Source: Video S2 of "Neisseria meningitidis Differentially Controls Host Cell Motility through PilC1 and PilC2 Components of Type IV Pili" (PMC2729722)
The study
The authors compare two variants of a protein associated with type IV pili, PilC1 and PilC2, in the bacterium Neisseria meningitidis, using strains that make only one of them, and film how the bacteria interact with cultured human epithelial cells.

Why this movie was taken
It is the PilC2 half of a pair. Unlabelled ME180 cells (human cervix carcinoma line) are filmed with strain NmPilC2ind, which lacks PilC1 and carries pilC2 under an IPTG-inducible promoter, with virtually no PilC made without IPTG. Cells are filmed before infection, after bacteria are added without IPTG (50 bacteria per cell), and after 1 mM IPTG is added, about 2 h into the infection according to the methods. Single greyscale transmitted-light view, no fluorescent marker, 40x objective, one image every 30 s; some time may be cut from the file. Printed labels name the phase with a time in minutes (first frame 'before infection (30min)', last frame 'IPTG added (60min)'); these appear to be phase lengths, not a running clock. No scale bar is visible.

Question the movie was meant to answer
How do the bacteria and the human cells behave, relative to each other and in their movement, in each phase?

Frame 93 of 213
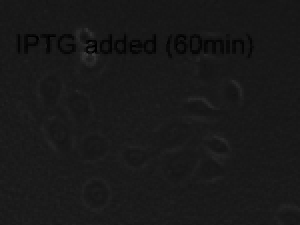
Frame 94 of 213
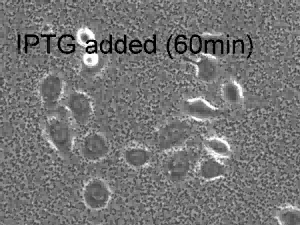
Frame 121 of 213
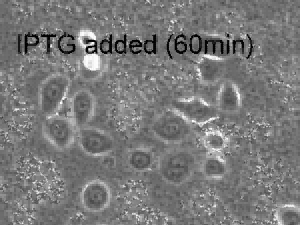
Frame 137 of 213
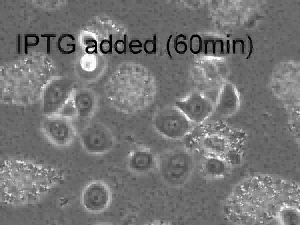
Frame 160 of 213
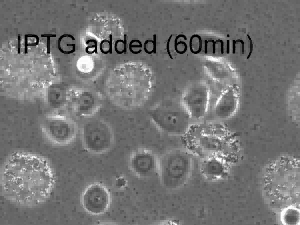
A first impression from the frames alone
The bacterial lawn condenses nearly at once into large patches that then contract, as if a loose network were tightening. Seen: after roughly 10 min of even scatter with IPTG, broad diffuse patches of comparable size appear in several places within a few minutes (116-128). Each then becomes sharper and smaller while the ground around it clears (128-146). I do not see many small clumps coarsening stepwise into large ones. Inference: induced PilC2 may bring pilus density past a threshold at which the lawn becomes linked over long distances, and PilT retraction then breaks it into contracting domains. That would resemble spinodal-like separation or gel contraction more than nucleation and growth. Alternatives are rapid small-clump merging hidden by resolution, or settling of loose suspended flocs. Compression resets near 121-122 affect the apparent onset.

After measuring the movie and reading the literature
Induced pili gather scattered bacteria into patches quickly
About ten minutes after pili are switched on, evenly scattered meningococci gather over several minutes into large round patches, in both movies of the paper, but the recordings cannot show whether a linked network tightens or small clumps merge too fast to see.

The tests that would settle how these patches form cannot be run on these files: tracking single bacteria over seconds, and comparing strains whose pili cannot retract. One test that could be run, contraction measured at fixed brightness, came out against the claim.

The patches themselves are real. In 2 of 2 movies an evenly scattered layer of meningococci gathers into large patches after induction. In the PilC2 movie, density variation on open ground stays near 0.2 until frame 112, about nine minutes after the IPTG label, then climbs to 0.76 at frame 136 and about 1.0 by 148. A compression reset at 122 exaggerates the softness of the patches, but they are visible before it.

Does the layer condense all at once? The evidence is mixed. The first reliable pattern is already broad, 36-54 px, and strengthens at nearly constant scale before longer scales follow. In the PilC1 movie, 2 of 2 open-ground patches emerge as broad blobs and sharpen within about a minute and a half. Yet joining of separate clumps is clear in 2 of 4 patches followed in the PilC2 movie, and a weak, passing 10-15 px excess suggests small clumps. Synthetic images under the same mask show that an early small-clump stage would have been detectable at 15-29 px, but that later merging looks much like a fixed-wavelength pattern. Frames 30 s apart could miss the early stage.

Do patches then contract? An adaptive texture threshold says the centre patch loses about 40% of its area. Fixed brightness thresholds show no shrinkage in that patch or at lower left; 0 of 4 patches shrink cleanly by both measures. What can be said is that gaps clear, and patches brighten and sharpen.

The source paper reports clustering into microcolonies on PilC induction and shows these patches in Figure 3. Figures 4, S1 and S2 do not analyse them. The nearest opened work describes uniformly dispersed gonococci aggregating by pilus-driven merging; simulations give colonies within minutes, and aggregation is known to depend nonlinearly on pilus number.

I favour ordinary pilus-driven aggregation at high density (~70%, inferred). A linked network separating at a preferred spacing stays possible (~20%); its linkage, driving force and threshold are untested. The claim covers two fields of one bacterial background on ME180 cells.

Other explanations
1. Linked network or spinodal-like separation followed by contraction, ~20%. For: early broad structure, near-fixed ~54 px scale at frames 119-129, broad onset in S1. Against: discrete clumps join in 2 of 4 patches; contraction fails a fixed-brightness test; synthetic merging at mean mass 67-133 gives nearly the same spectrum as a fixed 45 px pattern, so the spectrum cannot decide. Linkage is not visible.
2. Preformed flocs settling from above, ~4%. For: single focal plane. Against: patches build in place from evenly textured ground while gaps clear.
3. Compression or focus artefact, ~2% for the patches. For: resets change fine texture. Against: patches precede the 122 reset, persist through later ones, and appear in the published still of Figure 3.
4. Host-cell layout setting patch spacing, ~4%. Cell spacing is close to the measured scale and was not separated; the cell mask leaves only 43-52% of the field.

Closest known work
Nearest opened: PMC4565587 (passages). Same: initially uniform Neisseria agglomerate by pilus-mediated merging; projected area fraction first falls as colonies become three-dimensional. Differs: N. gonorrhoeae, no host cells or induction, ~2 h.
PMC8132470 (opened, passages): simulated homogeneous cells form colonies after a few minutes; merging is a fast pull, then slow rounding. Differs: computational, and colonies grow by single cells joining.
PMC4195755 (opened, commentary): tunable piliation in N. meningitidis gives strikingly nonlinear aggregation. Differs: no spatial dynamics in the passages read.
PMC5383330 (opened, passages): meningococcal microcolony dispersal, background on pilus-driven aggregation.
PMC5142622 (abstract only): pilT-null gonococci cannot aggregate into microcolonies.
The source paper's ref 15 was not found by search and not read.
Left as new: only the timing and early broad scale of synchronous patch formation after PilC induction in a dense layer, in two movies; not a new mechanism.

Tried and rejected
Contraction claim: weakened after a fixed-brightness check did not reproduce the texture-based shrinkage (a check against); the centre and left boxes touch label or cells. Local-maximum counts showed no clear trend. Segmentation and automatic merger links were unstable under codec speckle, and a check's printout was truncated. The first synthetic control was too faint and was rerun with higher contrast; bacterial number and packing are assumed. Centre-patch areas after ~165 were dropped as the patch leaves its box. Inward velocity was not mapped because compression speckle is not trackable.

